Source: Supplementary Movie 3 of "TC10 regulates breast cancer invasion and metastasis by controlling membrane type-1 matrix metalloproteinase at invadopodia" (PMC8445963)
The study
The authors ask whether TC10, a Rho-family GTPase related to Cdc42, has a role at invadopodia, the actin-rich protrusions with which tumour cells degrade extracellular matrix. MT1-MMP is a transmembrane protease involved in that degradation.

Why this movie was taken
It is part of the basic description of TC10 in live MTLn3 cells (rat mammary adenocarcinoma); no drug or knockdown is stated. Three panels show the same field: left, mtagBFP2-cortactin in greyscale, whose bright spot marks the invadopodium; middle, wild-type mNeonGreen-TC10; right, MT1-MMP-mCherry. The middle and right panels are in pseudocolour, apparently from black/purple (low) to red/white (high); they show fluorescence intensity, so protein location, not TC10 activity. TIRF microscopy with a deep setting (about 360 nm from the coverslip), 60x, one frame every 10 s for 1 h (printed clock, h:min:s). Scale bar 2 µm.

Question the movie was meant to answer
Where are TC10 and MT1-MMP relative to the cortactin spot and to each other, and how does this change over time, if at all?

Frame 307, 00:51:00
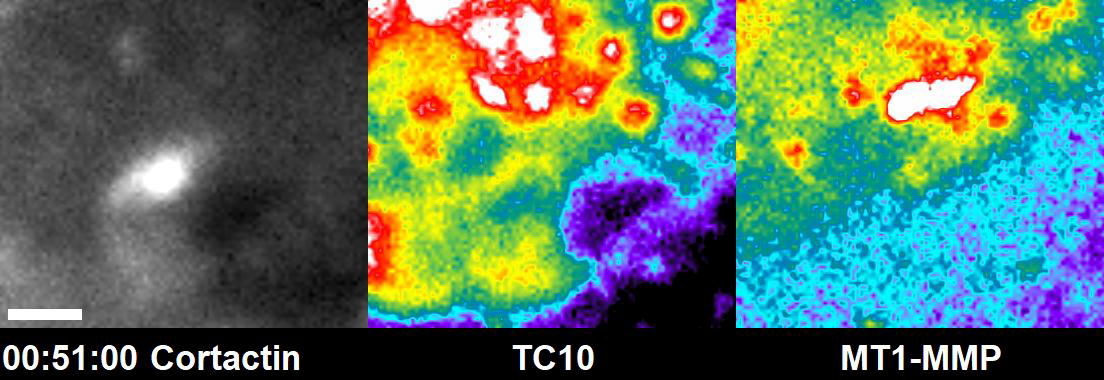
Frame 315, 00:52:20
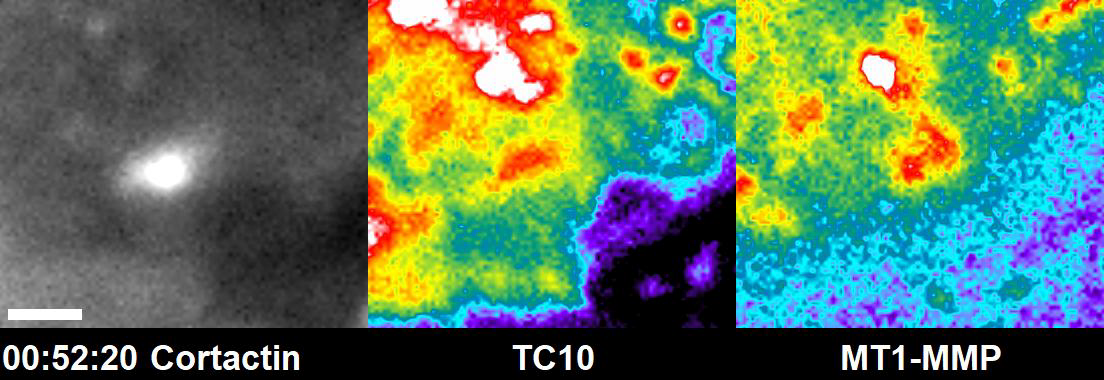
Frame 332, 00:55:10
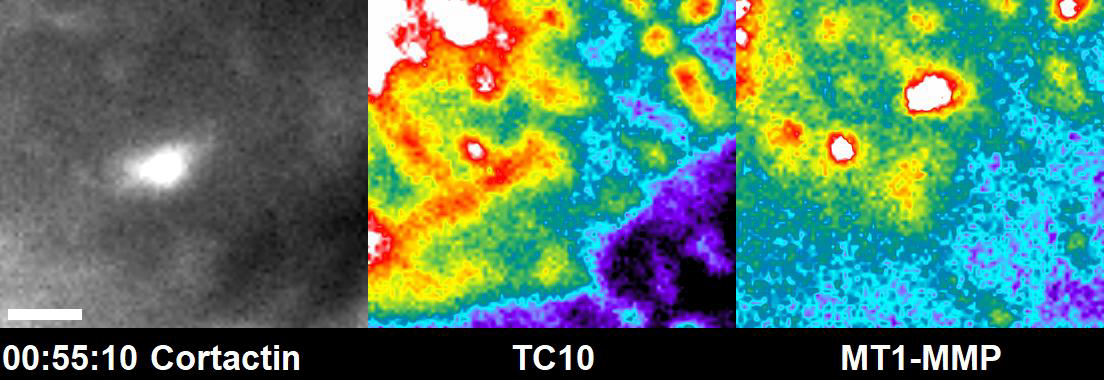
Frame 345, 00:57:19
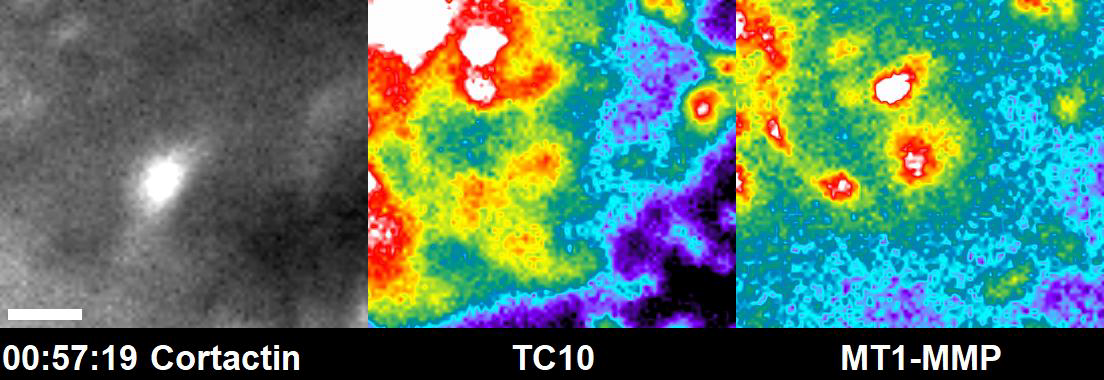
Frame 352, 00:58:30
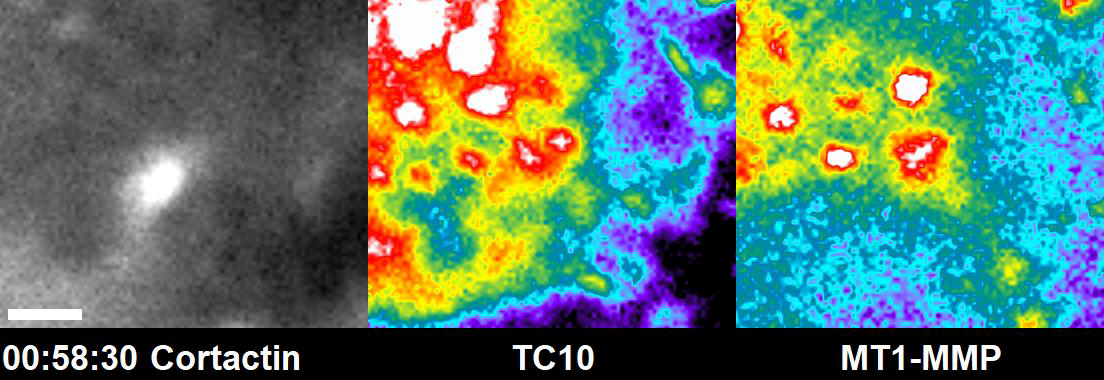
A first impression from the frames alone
An MT1-MMP compartment twice sends out an arm and leaves a separate MT1-MMP patch beside the invadopodium. Seen: an arm grows from the body at about 51:30. By 52:20 a separate hook-shaped patch has one end at the core while the parent draws back. The sequence repeats at 56:40-57:19: the sheets show a single large body at 56:30, then a body plus a patch within about 1 µm of the core at 57:19. TC10 differs between the episodes: it climbs together with MT1-MMP in the first, but is already over the core and then breaks into lobes in the second. Established: tubules from late endosomes can bring MT1-MMP to invadopodia in other cells. Inference: endosome fission may supply the site in portions, with variable TC10 content. The second patch later drifts to about 1.6 µm without a lasting gain at the core, so arrival need not mean delivery. A separate endosome rising into the TIRF field could mimic fission.

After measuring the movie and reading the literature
Protease-rich compartment reaches toward an invasive spot
In one cell, a bright compartment carrying the matrix-cutting enzyme MT1-MMP put out arms toward a single invadopodium at least six times in an hour; only one of the two late episodes shows signs of a piece breaking off, and the source paper already pictures similar earlier arms.

What cannot be settled comes first. Whether a piece of the compartment truly breaks off, and whether it reaches the cell surface, needs raw intensity, depth, speed and a surface reporter, none of which this clipped pseudocolour movie has. The checks that could be run were not kind to the claim: displayed signal is not conserved, and the core does not gain MT1-MMP in bursts more often than four other sites (18 against 18-37).

What is seen is this. Invadopodia need MT1-MMP from internal stores. Late in the hour a bright MT1-MMP body lies about 2-2.5 um behind one stable cortactin core. Arms appear in 2 of 2 named episodes. In episode 1 a lobe at frames 309-310 becomes a streak and then a hook over the core by 315. The body's displayed signal falls from 348 to 210 in 10 s and stays low for about 11 frames, while signal within 1 um of the core rises from 97 to 206. That suggests separation. Against it, an equal drop at 305-306 came with no core gain and reversed at once; a lobe was present from frame 298; the hook's core end is an older MT1-MMP spot; and the core side gained only about half of what the body side lost.

Episode 2 is weaker. The arm is seen in one frame, 341. A faint patch was already at the core, and body loss is late and within noise. The core edge did gain signal for about two minutes. An organelle rising into the deep TIRF field, or passing through, fits as well.

TC10 rises with MT1-MMP in episode 1 and is high and flat in episode 2. One against one does not show variable cargo.

Nor are there only two arms. By eye there are six episodes in the hour, including frames 12, 18, 27-30 and 294-295. An automatic bridge score gives 15 peaks, 10 with a core MT1-MMP peak within three frames, partly because the regions overlap.

The paper's Fig. 1g marks such arms at 02:40, 04:40 and 16:20 in this same movie, as colocalizations rather than fission. The nearest paper I opened reports MT1-MMP on endosomal tubules (PMC6599030); a review cites JIP3/4 tubules and WASH-exocyst contacts.

Verdict: real arms at one invadopodium in one cell, of a known kind. Separation is somewhat likely in episode 1 (55%) and unlikely to be settled in episode 2 (30%). Cause and delivery are untested, and no other movie opened can test them (0 of 2).

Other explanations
1. Separate neighbouring vesicles pass, cluster and disperse, overlapping at TIRF/HiLo resolution. For: lobes from 298, many moving puncta, an equal body drop at 305-306 without core gain, frequent gains elsewhere. Against: the episode 1 drop lasts and coincides with the core-side rise. About 30% for episode 1, 35% for episode 2.
2. An endosome or tubule moves axially into or out of the 360 nm field. For: the episode 2 arm lasts one frame with no simultaneous body loss; box totals not conserved. Against: stable field means exclude only a global focus change. About 10% for episode 1, 30% for episode 2.
3. Membrane or actin thickness change, or colour clipping. For: cortactin changes shape at 342-345; the body is clipped. Against: TC10 is flat at the core as MT1-MMP rises in episode 2; patches are mostly below saturation and persist. About 5% in each episode.

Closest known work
Nearest opened: PMC6599030 (WDFY2). Same: live GFP-MT1-MMP on tubular endosome domains (58% of WDFY2 tubules contain it), RAB4-positive, suggested to give rise to recycling vesicles; pHluorin-MT1-MMP exocytosis under TIRF. Differs: no single invadopodium followed with cortactin and TC10 in the passages read.
PMC8445963 (source, opened): same kind of arm at the same invadopodium in Fig. 1g, not described as fission.
PMC6028553 (opened; HRS-WASH): WASH/actin-dependent MT1-MMP recycling, cites WASH-linked tubule fission; no arm facing an invadopodium in the passages read.
PMC10049710 (review, opened): WASH, cortactin and exocyst at contacts of MT1-MMP late endosomes with the plasma membrane; JIP3/4; cites Monteiro 2013 and Marchesin 2015, the probable direct precedents. Neither was read (ids tried from memory, PMC3840913 and PMC4621837, are not in the open collection).
PMC3667784 and PMC3325185 (abstracts only): rapid turnover and repetitive insertion of MT1-MMP at invadopodia.
PMC6814785 (opened): only a citation of Marchesin found.
Left as new: the late episodes of this one invadopodium and their differing TC10 time courses (n = 1 each).

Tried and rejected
First colour-map path cut corners (median misfit 19), replaced by a density-weighted one (7.6). Template matching of Movie 3 into Movie 2 gave inconsistent positions; no match claimed. First lag analysis failed on NaN, rerun in a check. Core specificity tested against four sites: not supported. Strict mass conservation: not supported. Uniqueness of the episode 1 body drop: not supported, an equal drop occurs at 305-306. 'Only twice': rejected. Global focus shift and duplicated frames: rejected. Not run: a displaced-site control for the bridge score.

